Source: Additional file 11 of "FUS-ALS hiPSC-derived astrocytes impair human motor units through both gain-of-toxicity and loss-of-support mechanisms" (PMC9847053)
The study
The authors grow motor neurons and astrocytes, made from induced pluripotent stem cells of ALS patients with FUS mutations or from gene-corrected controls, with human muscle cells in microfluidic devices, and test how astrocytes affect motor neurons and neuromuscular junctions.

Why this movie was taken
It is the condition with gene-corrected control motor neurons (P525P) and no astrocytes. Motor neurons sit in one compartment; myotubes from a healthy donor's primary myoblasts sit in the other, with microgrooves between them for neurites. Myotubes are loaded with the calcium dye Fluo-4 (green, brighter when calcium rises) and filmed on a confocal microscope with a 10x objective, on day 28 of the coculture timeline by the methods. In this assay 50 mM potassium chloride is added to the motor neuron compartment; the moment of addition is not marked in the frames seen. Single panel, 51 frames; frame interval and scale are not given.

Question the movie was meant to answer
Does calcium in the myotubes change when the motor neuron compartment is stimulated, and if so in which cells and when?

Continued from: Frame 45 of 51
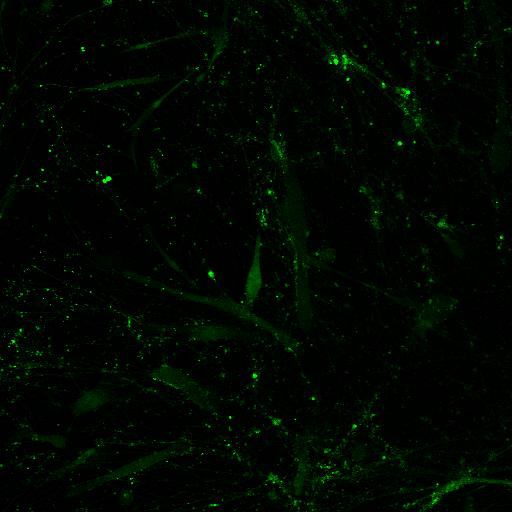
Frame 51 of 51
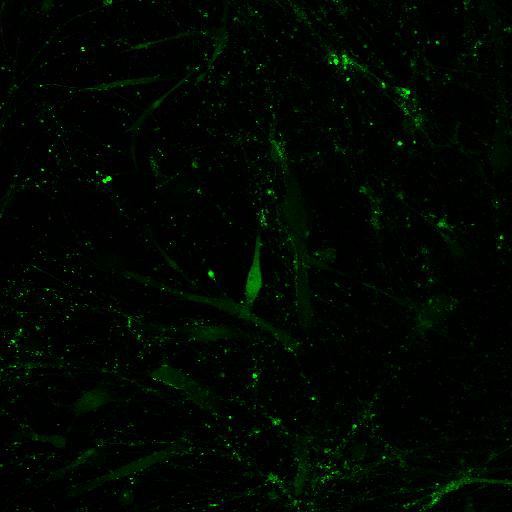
The spindle-shaped cell returns to distinct calcium transients. Its Fluo-4 dips slightly in frame 46, jumps along the body in frame 47, falls over the next two frames, then climbs again through frame 50 to a clear rise in frame 51, where the movie ends. The weakening I described at frame 38 was therefore temporary. Its store can still deliver a sizeable release, probably after refilling through SERCA, although a returning membrane trigger would look the same.

The touching, broad and short lower-left cells stay near rest, and the axons show no new surge. Over the movie, axonal calcium began to rise late in frame 9, filled the field by frame 11 and was nearly back to rest by frame 27, while only a few muscle cells changed with it. The spindle-shaped cell was cycling beforehand and outlasted that surge, so its activity is probably intrinsic, even though its largest transient came in frame 10. The long lower-left myotube, the broad myotube and the short lower-left cell are better candidates for neuronal recruitment, since all three rose within about a frame of axonal onset, but without a marked potassium addition or a receptor block, transmission remains unproven.

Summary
Control motor axons can reach healthy-donor myotubes through the microgrooves. If junctions work, axonal depolarization should release acetylcholine, and the depolarized muscle should release stored calcium, seen as brighter Fluo-4. At frame 1 most myotubes were at rest, but a short spindle-shaped muscle cell was already high in calcium and cycled before any visible axonal response. In frame 9 a long lower-left myotube rose about threefold along its length as the lowest fine processes, probably axons that took up dye, began to brighten. The axons were bright across the field by frame 11; the smooth gradient from scan line to scan line suggests one nearly synchronous rise lasting about a frame. The broad central myotube and a short lower-left cell rose in frame 10. The broad myotube had cleared most of its calcium by frame 12, whereas the short cell fired repeatedly until about frame 23. Axonal calcium fell steadily from frame 13, was about half gone by frame 20 and was nearly back to rest by frame 27. The spindle-shaped cell cycled throughout, peaking highest in frames 10 and 11, slowing around frames 36–46 and rising again in frames 47 and 51. Most myotubes never visibly responded.

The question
The movie answers this partly. Calcium changes in a few myotubes near the probable stimulation, while most stay dim. Frames 9 to 11 show the likely response: axons brighten across the field while the long lower-left myotube (frame 9), then the broad myotube and short lower-left cell (frame 10), rise. The spindle-shaped cell was active from frame 1, so its transients cannot be credited to stimulation, though the stimulus may have added to its frame 10 peak. In the study's myotube positive control, the response also begins in frames 9 and 10 and most muscle brightens strongly, so the sparse response here argues against potassium flooding the muscle chamber, without excluding a local leak. The similar onset suggests potassium was added at about this time, but because the addition is unmarked the latency is unknown, and coincidence does not prove synaptic transmission. In a similar human coculture, curare blocked the myotube calcium rise evoked by potassium on the neurons, while myotubes alone also fired spontaneously (PMC13759529), so both explanations are realistic.

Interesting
First, the spindle-shaped cell cycles before, during and after the axonal surge. It may be an immature muscle cell with its own pacing; I am fairly confident that it cycles without the surge, less in the identity. Tetrodotoxin or an acetylcholine receptor blocker would test for neuronal drive, store inhibitors the calcium source, and myogenic markers the cell type.

Second, the short lower-left cell fires repeatedly only between about frames 10 and 23, starting as axonal calcium rises and stopping as it nears rest, and its tip is usually brightest. A synapse near that end could explain this; confidence is low, since thickness or intrinsic firing could too. Bungarotoxin and presynaptic staining of the same cell, plus receptor block, would test it.

Third, axons rise widely and stay raised for well over ten frames, but few myotubes follow, even beside bright threads. Many contacts may be immature or silent, or some muscle unresponsive; the mismatch is clear, its cause uncertain. Direct acetylcholine application and faster imaging with an axon-specific calcium reporter would separate these possibilities.

